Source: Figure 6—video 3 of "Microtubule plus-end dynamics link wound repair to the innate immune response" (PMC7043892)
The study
The authors wound the epidermis of living adult C. elegans with a 405 nm laser and film what happens inside the cell, asking how the cytoskeleton, membrane compartments and signalling proteins behave in wound repair and in the immune response to injury. Most of the adult epidermis is one large multinucleate cell, hyp7, under the cuticle.

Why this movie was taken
It is a description of one marker in the adult epidermis; the caption mentions no wound, and a separate movie covers wounding. The worm carries juEx1919 (dpy-7p::GFP::RAB-5), which expresses GFP-tagged RAB-5, a marker of early endosomes, in the epidermis. No RNAi treatment is mentioned. Young adults were immobilised on a slide with levamisole; the paper's images of this strain are from a spinning disk microscope. Single panel, greyscale, GFP signal bright. The printed clock (min:sec) runs from 00:00 to 01:59; about 240 distinct frames suggest roughly 0.5 s per frame. No scale is stated for this movie.

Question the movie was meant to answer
What do RAB-5-labelled structures look like in the adult epidermis, and how, if at all, do they move or change over about two minutes?

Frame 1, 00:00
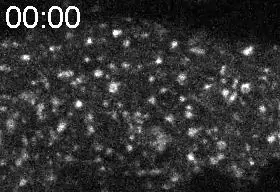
The adult epidermis keeps its early endosomes as many separate compartments spread through a shared cytoplasm, most of it probably the hyp7 syncytium under the cuticle. RAB-5 is a small GTPase: in its GTP-bound form it sits on early endosome membranes and recruits tethers and lipid kinases that let incoming endocytic vesicles fuse, and after GTP hydrolysis it is extracted to the cytosol. From these endosomes, cargo is recycled to the plasma membrane or sent on toward lysosomes as RAB-5 gives way to RAB-7. In many cells, motors carry endosomes along microtubules, with pauses, fusion and fission.

Here GFP::RAB-5 marks dozens of puncta over a faint haze, probably the cytosolic pool plus out-of-focus endosomes. The compartments vary in size and brightness. A few larger ones look like rings with a dimmer centre, as expected if RAB-5 coats the membrane around a lumen, though noise makes this tentative. Others lie in pairs, short rows or elongated bodies, which could be tubules, docked endosomes or unresolved neighbours. A broad, soft patch may be a cluster below focus.

No wound is evident, so this is probably the resting population. One frame cannot show motion; the next two minutes will test whether these endosomes travel, jiggle in place, fuse or split.

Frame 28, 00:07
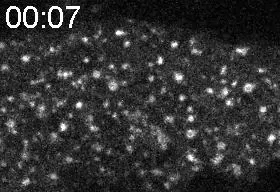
Over these seven seconds, most early endosomes hold their neighbourhoods and jiggle, without long runs across the epidermis. GFP::RAB-5 compartments that can be followed typically end about a fifth of their own apparent width from where they began. Only a few move a full width, in different directions, so the whole worm sliding cannot explain it. Such short excursions would fit endosomes that are tethered or confined by crowded cytoplasm and cytoskeleton, with brief motor tugs possible.

The membranes themselves are more restless. Near the tissue edge, a large elongated body bends into a shallow V and then flattens, either a deforming endosome or two touching ones rearranging. Farther inside, a thin strand bridges one endosome and the large ring beside it until about 00:02. By 00:03 the strand is gone, and the endosome has rounded up about its own width farther from the ring. A stretched tubule that breaks and recoils would do this, though the strand could instead have tilted out of focus. No fusion is clear.

That ring keeps its dim centre at several time points and a second now shows one, strengthening the earlier reading of RAB-5 coating a lumen.

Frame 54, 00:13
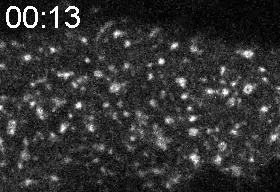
The early endosomes stay local, but they keep reshaping. Most GFP::RAB-5 compartments are still beside the same neighbours after six more seconds, supporting confinement over directed transport for this population.

The elongated body near the tissue edge, earlier V-shaped, gathers into a bright, rounder endosome with a faint tail. That could be membrane drawn into a tubule, as in recycling elsewhere, or a dim neighbour beside it. Farther inside, two bright endosomes gain faint material between them late in the interval; a tubule or small vesicle could do this, but they remain separate. One just below them dims over the last few seconds and looks more ring-like. It may be shifting in depth or losing RAB-5, and one focal plane cannot decide.

One large ring keeps its dim centre while another flattens and loses it, perhaps by tilting or deforming. Near the upper edge, a short faint streak already present at 00:07 lengthens over the next few seconds, and by 00:13 it sweeps into an arc several endosome widths long. A growing tubule or carriers strung along one track would look like this. No fusion or fission is certain.

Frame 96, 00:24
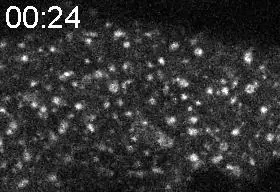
The early endosomes remain local over these eleven seconds, but the thin membrane linked to them turns over faster than the larger bodies move. The arc near the upper edge straightens into a streak, then is gone by 00:17, with small puncta left nearby. Farther inside, a faint tail running from one endosome fades over the next few seconds while the endosome itself stays. Recycling tubules that retract or break into vesicles would look like this, as would tubules tilting out of the focal plane.

The larger compartments also reshape. A three-part row of GFP::RAB-5 compacts by 00:20 into a shorter body, then stretches again at a new angle, and a diffuse patch below it condenses into a bright, round endosome, perhaps by clustering or by moving into focus. On the opposite side, a close pair near the lower edge becomes one brighter spot with a thin tail, a candidate for fusion, though overlap would look the same. The two bright endosomes with material between them earlier are still separate, so that contact did not lead to merging.

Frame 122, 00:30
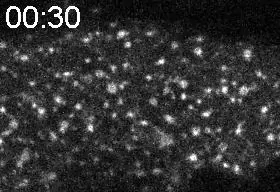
One early endosome now makes a short directed excursion, qualifying the earlier picture of jiggling alone. Its GFP::RAB-5 signal only creeps until about 00:28, then moves over a diameter in about two seconds, away from the bright endosome beside it, and becomes elongated along its path. The neighbour moves far less, so the whole worm sliding cannot explain it. A motor briefly pulling a confined compartment along a microtubule is the likely cause, though neither is visible here.

Nearby, the large ringed endosome shifts about half its width while dim material on its opposite side stays put and looks stretched, as if the membrane were anchored or caught on a second compartment. Another endosome keeps its tail for all six seconds as it swings to a steeper angle, so some tubule-like extensions are not fleeting.

Near the lower edge, an elongated body resolves into two separate spots from about 00:27. Fission is a candidate, but its two parts already differ in brightness before they separate, which favours two touching endosomes drifting apart. Most others remain local.

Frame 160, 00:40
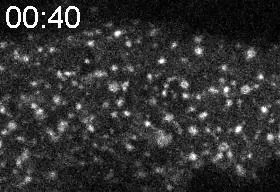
The early endosomes stay mostly local while their membrane extensions lengthen, bend and shorten within seconds. The endosome whose tail had swung steeply now tilts back and stretches at 00:33, with faint GFP::RAB-5 trailing from both ends, then compacts into a bright, short body by 00:38. Brief pulling followed by recoil of a tubule would do this; a tubule turning out of focus or a small neighbour merging is also possible.

Farther inside, faint material beside a bright endosome resolves by 00:38 into a thin arc reaching toward a small punctum. It could be a curved tubule or a row of vesicles, perhaps bent around an unlabelled organelle.

Near the lower edge, one of the two spots from the candidate fission holds until 00:36, then apparently jumps more than its diameter toward a ringed endosome, looking elongated at 00:38. This would be a second short, probably motor-driven excursion, unless one spot faded as another came into focus. No merging is clear. That ring and another keep dim centres, supporting a RAB-5-coated lumen.

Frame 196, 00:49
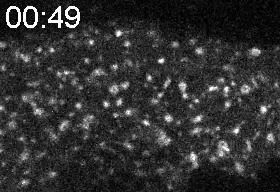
A thin early-endosomal strand now bridges two endosomes as one of them slides back toward the other. A tail on the first swings round from about 00:43, and by 00:46-00:47 faint GFP::RAB-5 reaches the second, the endosome that made the earlier excursion. From 00:44 to 00:49 that endosome returns by nearly its own width along the same line, while the first hardly moves. The strand parts by 00:48, leaving a punctum and a short stub. A tubule under tension that then breaks would do this; a row of carriers beside a motor-driven return would too.

The arc beside the bright endosome is still curved at 00:41, loses its curved end by about 00:42, and straightens into a short rod by 00:44, as a retracting tubule might. The punctum at its far end was already a distinct bead, and a faint link to it comes and goes, so scission there is not shown. The bright endosome then elongates toward the punctum below it, nearly touching by 00:49; this may be docking, but fusion is not shown.

Another endosome stretches along its persistent tail at 00:43-00:46, then partly recoils. Near the lower edge, the ringed endosome and its neighbours pack closer together without clearly merging. Most compartments remain local.

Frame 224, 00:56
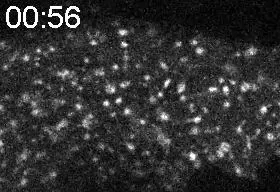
The early endosomes keep making brief contacts and extensions without committing to fusion. The bright endosome and the punctum that nearly touched it at 00:49 are apart again by 00:56, so that contact looks like transient docking, or simply close passage. Nearby, the GFP::RAB-5 rod left by the straightened arc gains a thin, curved link to an endosome above it, clearest at 00:52-00:53. By 00:56 the link is gone, the rod is short and bright, and the endosome points toward it. A tubule that bridged and then recoiled or broke would do this; a passing row of small carriers would too.

Near the upper edge, an endosome sends out a short tail from about 00:52, then its body shifts the same way, as if pulled along its own extension, probably by a motor. Below it, a diffuse patch draws out by 00:56 into a faint, beaded line, either a thin tubule or aligned vesicles. Most other compartments remain local.

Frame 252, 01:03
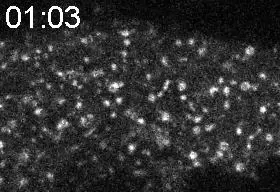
Early endosomes now give the strongest candidate for a lasting contact so far. The elongated compartment beside a large, ring-like endosome closes the gap after 00:58, and from 00:59 to 01:03 the two form one bright body. A lobe still projects from it, so this could be docking, the start of RAB-5-driven tethering and fusion, or overlap; mixing of their membranes is not shown.

Just below, another bright endosome dims by 00:59, sends faint material toward its neighbour, and by 01:03 is a stretched, patchy cloud. It may be drawing out into tubules or small vesicles, losing RAB-5, or leaving focus.

Thin membrane keeps rearranging in both directions. The beaded line near the upper edge gathers into a punctum from 00:59, while a short rod elsewhere lengthens toward the nearby punctum. Several larger endosomes, including one that previously looked filled, now show dim centres, again fitting RAB-5 around a lumen. Most others stay local.

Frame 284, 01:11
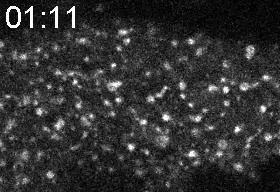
Early-endosomal membrane now draws into longer strands, while most larger compartments stay local. Away from the tissue edge, a diffuse GFP::RAB-5 patch thins toward a neighbouring row by 01:05, and a faint beaded line several endosome diameters long links them through 01:11. Its persistence makes flicker unlikely; a drawn-out tubule or small carriers along a shared track, perhaps a microtubule, would fit.

Near the upper edge, a ring-like endosome gains a bright spot on its inner side at 01:05 and is two-lobed from 01:07 through 01:11, with hints of two dim centres. This could be docking, a stalled or early fusion, or one compartment constricting before fission; a neighbour rising into focus would look similar.

The short rod that had lengthened toward a punctum shifts and lies against it by 01:11, mostly after 01:09, as a recoiling tubule or a carrier being pulled in would. The large lobed body in the central cluster stays joined, suggesting stable contact, without proving fusion.

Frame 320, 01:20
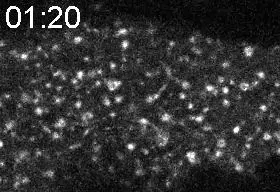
Early-endosomal membrane now forms its most extensive thin network so far, while most larger compartments stay local. The rod that had pulled in by 01:11 thins and lengthens, and by 01:15 it curves up toward a dim endosome. A fainter GFP::RAB-5 strand already runs from that dim endosome toward another bright one at 01:13, and by 01:18 the two strands meet in a V. A branching tubule drawn out by motors would fit, as would separate tubules or carriers meeting along crossing tracks; continuity between the endosomes is not shown. Elsewhere, a strand beside a large ringed endosome comes to bridge it to a neighbour by about 01:20.

The long beaded line noted earlier narrows to a fine link at 01:15-01:17, then opens a gap as one part becomes a bright, compact body by 01:20. Scission with recoil is plausible, or loss of focus.

Near the upper edge, the two-lobed endosome becomes one rounded body by 01:15 and stays so. This favours fusion or relaxation over the fission suggested earlier, although rotation of the pair could hide a lobe. The central lobed body remains joined but shows dim interiors, so its lumens may still be separate.

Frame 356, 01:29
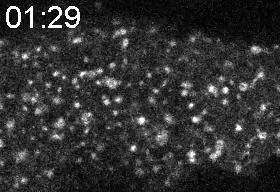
The thin early-endosomal network now comes apart within seconds, leaving most larger endosomes in place. The two GFP::RAB-5 strands still meet in a V at 01:23. A gap then opens beside the junction by about 01:24-01:25 while the other strand briefly sharpens, and at about 01:26 that one parts too, its ends drawing back toward the endosomes on either side. Scission of stretched tubules would fit, as would carriers dispersing along tracks; loss of focus could add to it. Similarly, a faint link between a bright endosome and a diffuse patch is gone by 01:27, and that endosome is rounder.

A small endosome below the second strand's end moves up beside the ringed one there by 01:24 and stays. They remain distinct, so this is docking or close apposition. Near the lower edge, another ringed endosome and the one below it close up from about 01:26, and by 01:29 they form a continuous chain.

Not every extension is fleeting: one strand bridges a large ringed endosome and its neighbour for all nine seconds, bending as the neighbour swings. Near the upper edge, the rounded endosome shifts about half its width along the tissue at 01:20-01:22 and stays elongated, probably pulled, without clearly resolving again into two lobes.

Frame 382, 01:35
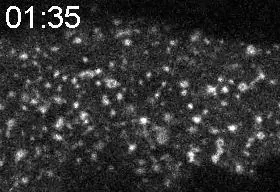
Two early endosomes make short directed excursions about a second apart, while most neighbours stay put, so local pulling rather than drift of the worm must be responsible. The first creeps until 01:31, then jumps toward the endosome below it and is stretched along its path at 01:32, ending about two of its own widths from where it began. By 01:34 it has shortened and shows a dim centre. The second holds still until about 01:32, then slides sideways by roughly its own width and lengthens along its path by 01:35. Brief motor engagement followed by renewed confinement would fit the first; the second is still displaced.

The strand between the large ringed endosome and its neighbour still bridges them at 01:35, about 15 seconds after it formed. This looks like a stable tubule-like contact, though shared membrane is unproven. A second tail, below the first moving endosome, is less stable: its link fades by 01:32, leaving a rounder, ringed endosome and separate puncta, yet a beaded line returns by 01:35. That reversal favours aligned carriers or a tubule crossing focus over permanent scission.

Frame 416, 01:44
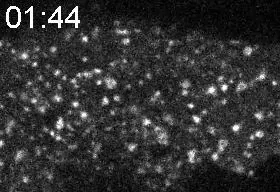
The early endosomes remain mostly local, and the one that slid sideways now springs back. It is farthest out at 01:37, about one and a half of its own widths from where it began. By 01:40 it has recovered more than half of that distance, and its GFP::RAB-5 signal is compact by 01:44. An elastic tether would do this, perhaps a tubule or cytoskeletal link, as would a motor that let go or reversed. Another endosome, near the upper edge, barely shifts but rounds up by 01:42.

A long thin strand forms below one of the brightest endosomes. A compact endosome there spreads out from 01:37, and by 01:39 a faint, curved line several endosome widths long runs from its place; bright puncta have re-formed at that end by 01:44. An endosome drawn out into a tubule that then gathers again would fit, as would a passing change of focus. In the central cluster, the elongated row thins into a beaded line, while the large compartment beside it draws in its side extension and is rounder by 01:42.

The strand beside the large ringed endosome dims but still bridges the pair. The beaded line that had re-formed is separate puncta again, favouring aligned carriers. Near the lower edge, the chain parts above its lowest member by about 01:40, while the bead stays pressed against the ring: docking, possible fusion, or overlap.

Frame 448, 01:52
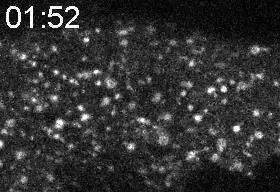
One early endosome near the upper edge appears to be pulled along the tissue in two steps, while most others stay local. Its GFP::RAB-5 signal tilts and lengthens at 01:45 and has moved about half its width by 01:46. It slips back by 01:49 with a small lobe ahead of it, then advances again, and by 01:52 it is a ring most of a width further along, with thin material stretched ahead. A motor pulling on a tubule against a tether would do this. In a second short excursion, a small endosome below the central cluster holds still until 01:50, then moves about its own width toward a neighbour that is itself elongating; they remain distinct.

Thin membrane differs in how long it lasts. The strand between the large ringed endosome and its neighbour is kinked and fainter by 01:52 but still bridges them, about half a minute after it formed. Below one of the brightest endosomes, beads stay lined up along the path of the recent thin strand, as carriers on a shared track or a thinned tubule would. The broad patch seen since the start rounds into a ring as its upper extension becomes sparse puncta, consistent with retraction or carrier release; its dim centre suggests a lumen.

Another endosome brightens from about 01:48 and persists, probably by rising into focus, though RAB-5 recruitment is possible.

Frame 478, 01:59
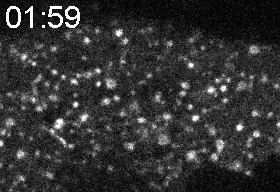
Early-endosomal membrane draws into another long strand in the last seconds, while most compartments still hold their places. Below one of the brightest endosomes, GFP::RAB-5 puncta already lying in line keep their order until about 01:56; then one lengthens along the line, and by 01:59 a thin, nearly continuous rod points at a punctum beyond its end. A tubule pulled out by a motor would look like this, as would small carriers running along one track.

The longest-lived strand comes free at the same time. Its links to the large ringed endosome and to the neighbour fade by 01:55, leaving a separate rod that shrinks toward a punctum by 01:59. Scission at both ends would do this, though the rod could also be tilting out of focus. Near the upper edge, an elongated endosome becomes compact and bright by 01:53 and stays so, suggesting recoil or a turn end-on. A faint strand toward another large ring is clearest at 01:54-01:55 and gone by 01:59. The small endosome that had moved toward its neighbour slides most of the way back by 01:55.

Over two minutes, this movie shows locally confined, often ring-like endosomes with brief excursions and fast-changing thin extensions. Motors, scission and fusion remain inferences, and no overall redistribution of RAB-5 is evident.

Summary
The adult epidermis sorts endocytosed material through many separate early endosomes. Active RAB-5 on their membranes promotes tethering and fusion; in other cells, motors move such compartments mostly over short distances, with occasional long runs along microtubules [PMC3167862]. In this movie, roughly a hundred bright GFP::RAB-5 compartments stay scattered from 00:00 to 01:59. Most jiggle among the same neighbours. Of those that could be followed for a minute or more, about two thirds end within one apparent width of their start, as expected of tethered or crowded organelles. Several larger ones look ring-like, fitting RAB-5 around a lumen.

Brief excursions interrupt this confinement, and several reverse: an endosome that jumps at 00:28 slides back at 00:44-00:49, one that slides out at 01:32-01:37 recovers more than half the distance by 01:40, and one that moves at 01:50-01:52 is mostly back by 01:55. Thin extensions usually change faster: a strand to a ring is lost by 00:03, strands meet in a V by 01:18 and part by 01:26, and a rod forms by 01:59. One strand instead bridges two endosomes from about 01:20 until it comes free near 01:54. Contacts range from a near touch at 00:49, gone by 00:56, to a two-lobed endosome at 01:07-01:11 that is rounded by 01:15. Pulling, scission and fusion would explain these changes, but focus shifts and overlap remain possible. No overall redistribution of RAB-5 is evident.

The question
The movie answers the question partly. It shows clearly that RAB-5 structures are numerous, scattered puncta of varied size, with some ring-like compartments (01:03, 01:29, 01:59) and occasional rods or beaded lines (01:03, 01:59). It also shows that most remain local for two minutes, while a few move one to two of their own widths within seconds, and that most thin links come and go.

It does not establish whether thin links are tubules or rows of vesicles, or whether any fusion or fission is real. One focal plane, one label and no stated scale leave mechanism, speeds and sizes open.

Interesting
1. Displaced endosomes often spring back. An elastic tether, such as a membrane tubule or a cytoskeletal link, could hold them while a motor tugs. I am confident of the returns, less so of the cause. Imaging with a microtubule marker, and disrupting microtubules, actin or motors, would test it.

2. Beaded and continuous lines alternate along similar paths: one path below a bright endosome carries a faint strand at 01:39, aligned beads from 01:44 and a rod at 01:59. Carriers may share tracks, or tubules may cross focus. Confidence is moderate that the path recurs, low on which explanation holds. In the paper's companion movie, RAB-11 compartments are often short rods, so imaging RAB-5 with RAB-11, in fast volumetric or super-resolution mode, would help separate these.

3. The broad, diffuse patch at 00:00 resolves in place into a ring with a dim centre, clearest around 01:33, 01:42 and 01:52, about the size of the other ringed endosomes and with fainter material beside it. A large endosome settling into focus or rounding up fits better than a loose cluster alone. I am confident of the ring, unsure what changed. Z-stacks with RAB-7 and lysosome markers would help, and endogenously tagged RAB-5 would check whether transgene expression enlarges endosomes.

